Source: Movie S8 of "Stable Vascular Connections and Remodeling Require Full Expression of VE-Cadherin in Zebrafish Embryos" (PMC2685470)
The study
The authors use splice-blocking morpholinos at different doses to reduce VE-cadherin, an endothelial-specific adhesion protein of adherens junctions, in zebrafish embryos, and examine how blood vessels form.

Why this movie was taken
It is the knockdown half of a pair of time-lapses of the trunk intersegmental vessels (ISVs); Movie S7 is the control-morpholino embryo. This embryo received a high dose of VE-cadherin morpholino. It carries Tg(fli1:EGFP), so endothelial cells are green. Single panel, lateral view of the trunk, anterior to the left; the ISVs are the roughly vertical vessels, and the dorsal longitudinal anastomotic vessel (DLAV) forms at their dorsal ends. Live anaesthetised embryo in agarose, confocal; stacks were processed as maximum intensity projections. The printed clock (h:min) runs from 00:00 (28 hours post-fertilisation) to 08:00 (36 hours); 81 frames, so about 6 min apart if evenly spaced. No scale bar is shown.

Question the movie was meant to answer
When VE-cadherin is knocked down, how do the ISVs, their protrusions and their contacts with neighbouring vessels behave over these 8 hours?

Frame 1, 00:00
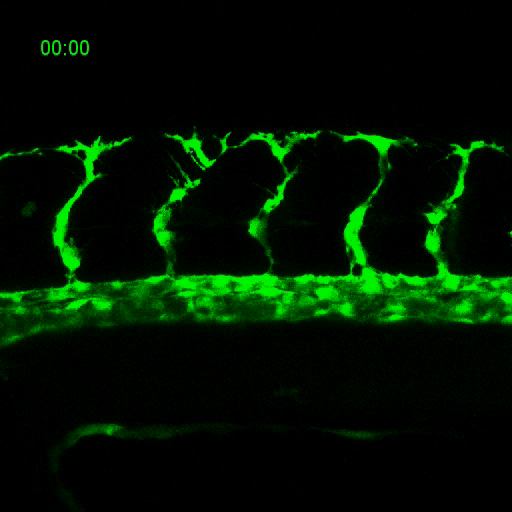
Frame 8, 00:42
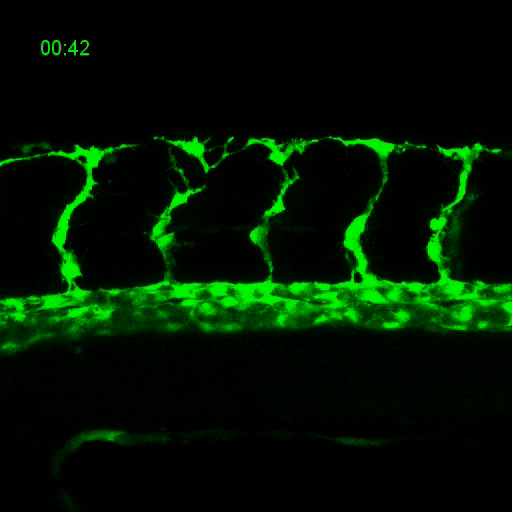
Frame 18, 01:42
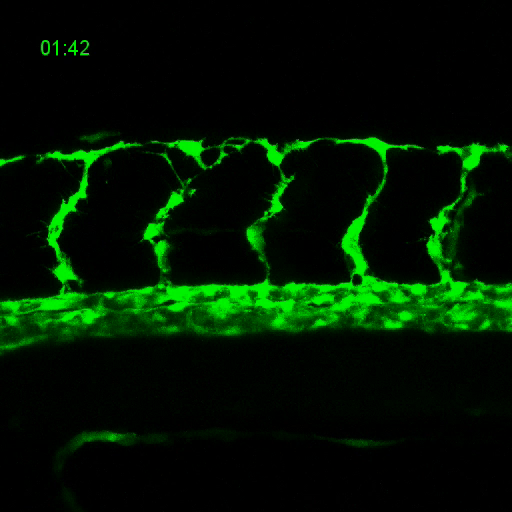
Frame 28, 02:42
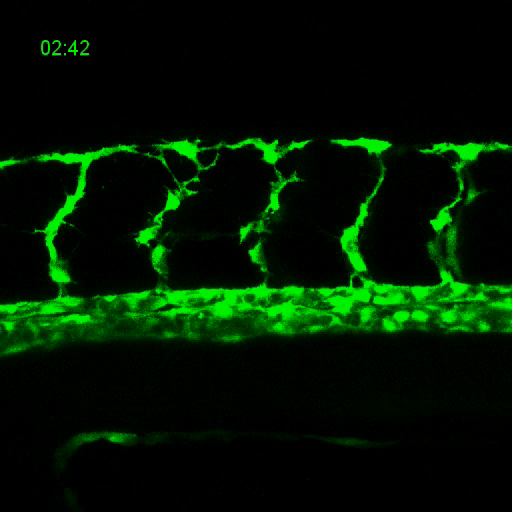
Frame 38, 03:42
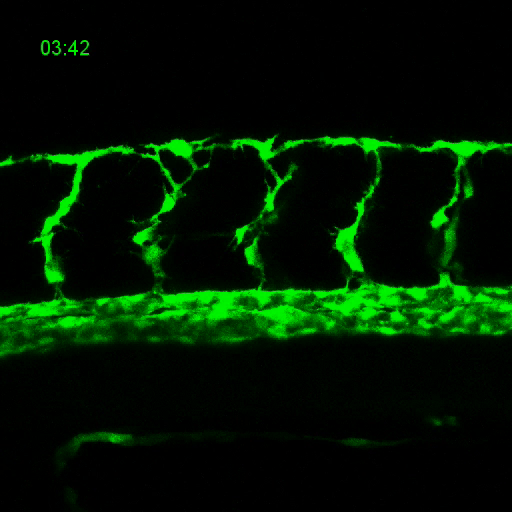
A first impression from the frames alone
The two-armed roof attachment appears to arise by repair of a broken sprout along separate threads. Seen: at 00:00 the dorsal cell and the upper stalk cell face each other across a gap, both with fine, roughly parallel threads pointing into it. The stalk then gains one strand to the roof toward the first ISV and one to the process looping from the dorsal cell. Both are visible by about 02:00, thicken, and form a smooth-sided loop by 05:42 that lasts to 08:00. Inference: the threads may be retraction fibres or guides left by a recent break, and regrowth along more than one of them would leave a duplicated arm. That would make the loop a scar of failed cohesion, distinct from ordinary branching. The break itself happened before the movie, if it happened.

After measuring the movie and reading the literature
A gapped vessel rejoins by two arms
In one zebrafish embryo with little VE-cadherin, a vessel sprout with a gap in it joined the roof vessel by two arms around a lasting hole, but an unbroken neighbour also formed two arms and another that nearly parted rejoined by one, so the ring is not a reliable sign of a repaired break.

First, what could not be tested or went against the idea. Nothing here shows the second vessel before 28 hpf, so a break was never seen. One near-break that the movie does contain went the other way: the fourth vessel's neck faded from about 80-106 grey levels to 22-36 at frames 40-48 and thickened again as a single arm. And my earlier evidence for parting cells, a widening gap (8.9 to 24.8 px), proved to be mainly two protrusions withdrawing; the dorsal cell's body stayed put.

What is seen. At the start the second vessel is in two pieces, with only background signal between them (6, against 64-86 in the intact third vessel). A stalk thread touches the roof, loosens and rejoins between frames 8 and 16. On the other side a thin new bridge appears at frames 14-16. From 02:00 to 08:00 the two arms enclose a hole in every frame, and its walls brighten. This is one event in five vessels. Only one of four starting threads clearly became an arm, so duplication along retraction fibres is not supported.

A gap is not needed for such a structure. The third vessel, connected throughout, grew a side branch to the roof and kept a fork to the end. Thus 2 of 5 morphant vessels ended with two arms, one with a prior gap and one without. In the control, an intact vessel formed a loop by a side knob and a thread; it shrank from 174 to 45 px and disappeared by frame 59. Other control holes were small or doubtful.

What is inferred. Both kinds of arm are best explained as second filopodial contacts that thicken. In this morphant they persisted (2 of 2), whereas the one clear control loop did not. The cause is untested: VE-cadherin loss, absent flow and the larger loop size are all possible. Loops persist without flow in the subintestinal vein (PMC4401649), and the paper's own flowless embryo in Figure 6E shows a second strand beside an ISV that may or may not be a fork.

The source paper reports contacts that form and retract, and lasting filopodia. Figure 7B crops out the second vessel's ring, but shows the third vessel's fork without comment; 7A shows the control loop. Tip-stalk dissociation is known from cdh5 mutants (PMC6119192). What remains new is a description of lasting two-armed attachments in two vessels of one embryo. Verdict: observation confirmed; scar of repair not supported.

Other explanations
(a) Broken sprout repaired along threads left by the break. For: opposed tapered ends at frame 1; tip/stalk dissociation exists in cdh5 mutants. Against: 1 of 4 threads used; the threads behave as moving filopodia; ISV3 and the control loop had no gap; ISV4 nearly parted and rejoined by one arm; the gap's lengthening is protrusion withdrawal. About 12% as stated. That tip and stalk were once joined, by itself: about 50%, not shown. (b) The dorsal cell came from a neighbour and the stalk merely met it. For: at the start it is linked towards the third ISV by its right process, not to its stalk. Not excluded; about 13%. (c) Overlap of left and right sides in the projection. Against: both arms move with the same fork for 6 h; about 5%; no depth data.

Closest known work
PMC2685470 (opened): same movie; unstable ISV-ISV contacts and persistent filopodia; differs in not describing the ring, ISV3's fork or the gap. PMC6119192 (opened at passages): cdh5 ubs25 mutants share tip cell/stalk cell dissociation with nulls; nearest for the gap; no two-armed rejoining in those passages. PMC4401649 (opened at passages): loops form by sprout fusion and are removed by pruning or collateral fusion in the subintestinal vein, and remain without flow; nearest for loop fate; different vessel. PMC8380458 (opened at passages): rasip1 mutants, junction detachment at the ISV base; different gene and site. PMC2808391 (opened at passages): VE-cadherin knockdown with normal ISV sprouting reported. Left as new: only the description of lasting two-armed ISV-roof attachments in 2 of 5 ISVs of one morphant.

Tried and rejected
Left/right minimum-brightness split: failed on the left arm because the dividing line cut its base; replaced by the hole measure. "The two pieces draw apart" (my first report): withdrawn after a check. A faint thread across the gap in frames 5-9 (weakest 7-13 grey, background 2.5-4): at the detection limit, not used. Control neck reading for the leftmost ISV: invalid, as it leaves the frame; the other four control necks never fell below 24. ISV3's neck reading after about frame 56 may include its second arm. Not possible here: imaging before 28 hpf, single-cell labels, laser cuts, a flowless time-lapse. Ten searches found no paper on two-armed rejoining of an ISV; two known VE-cadherin papers sought by title were not returned.

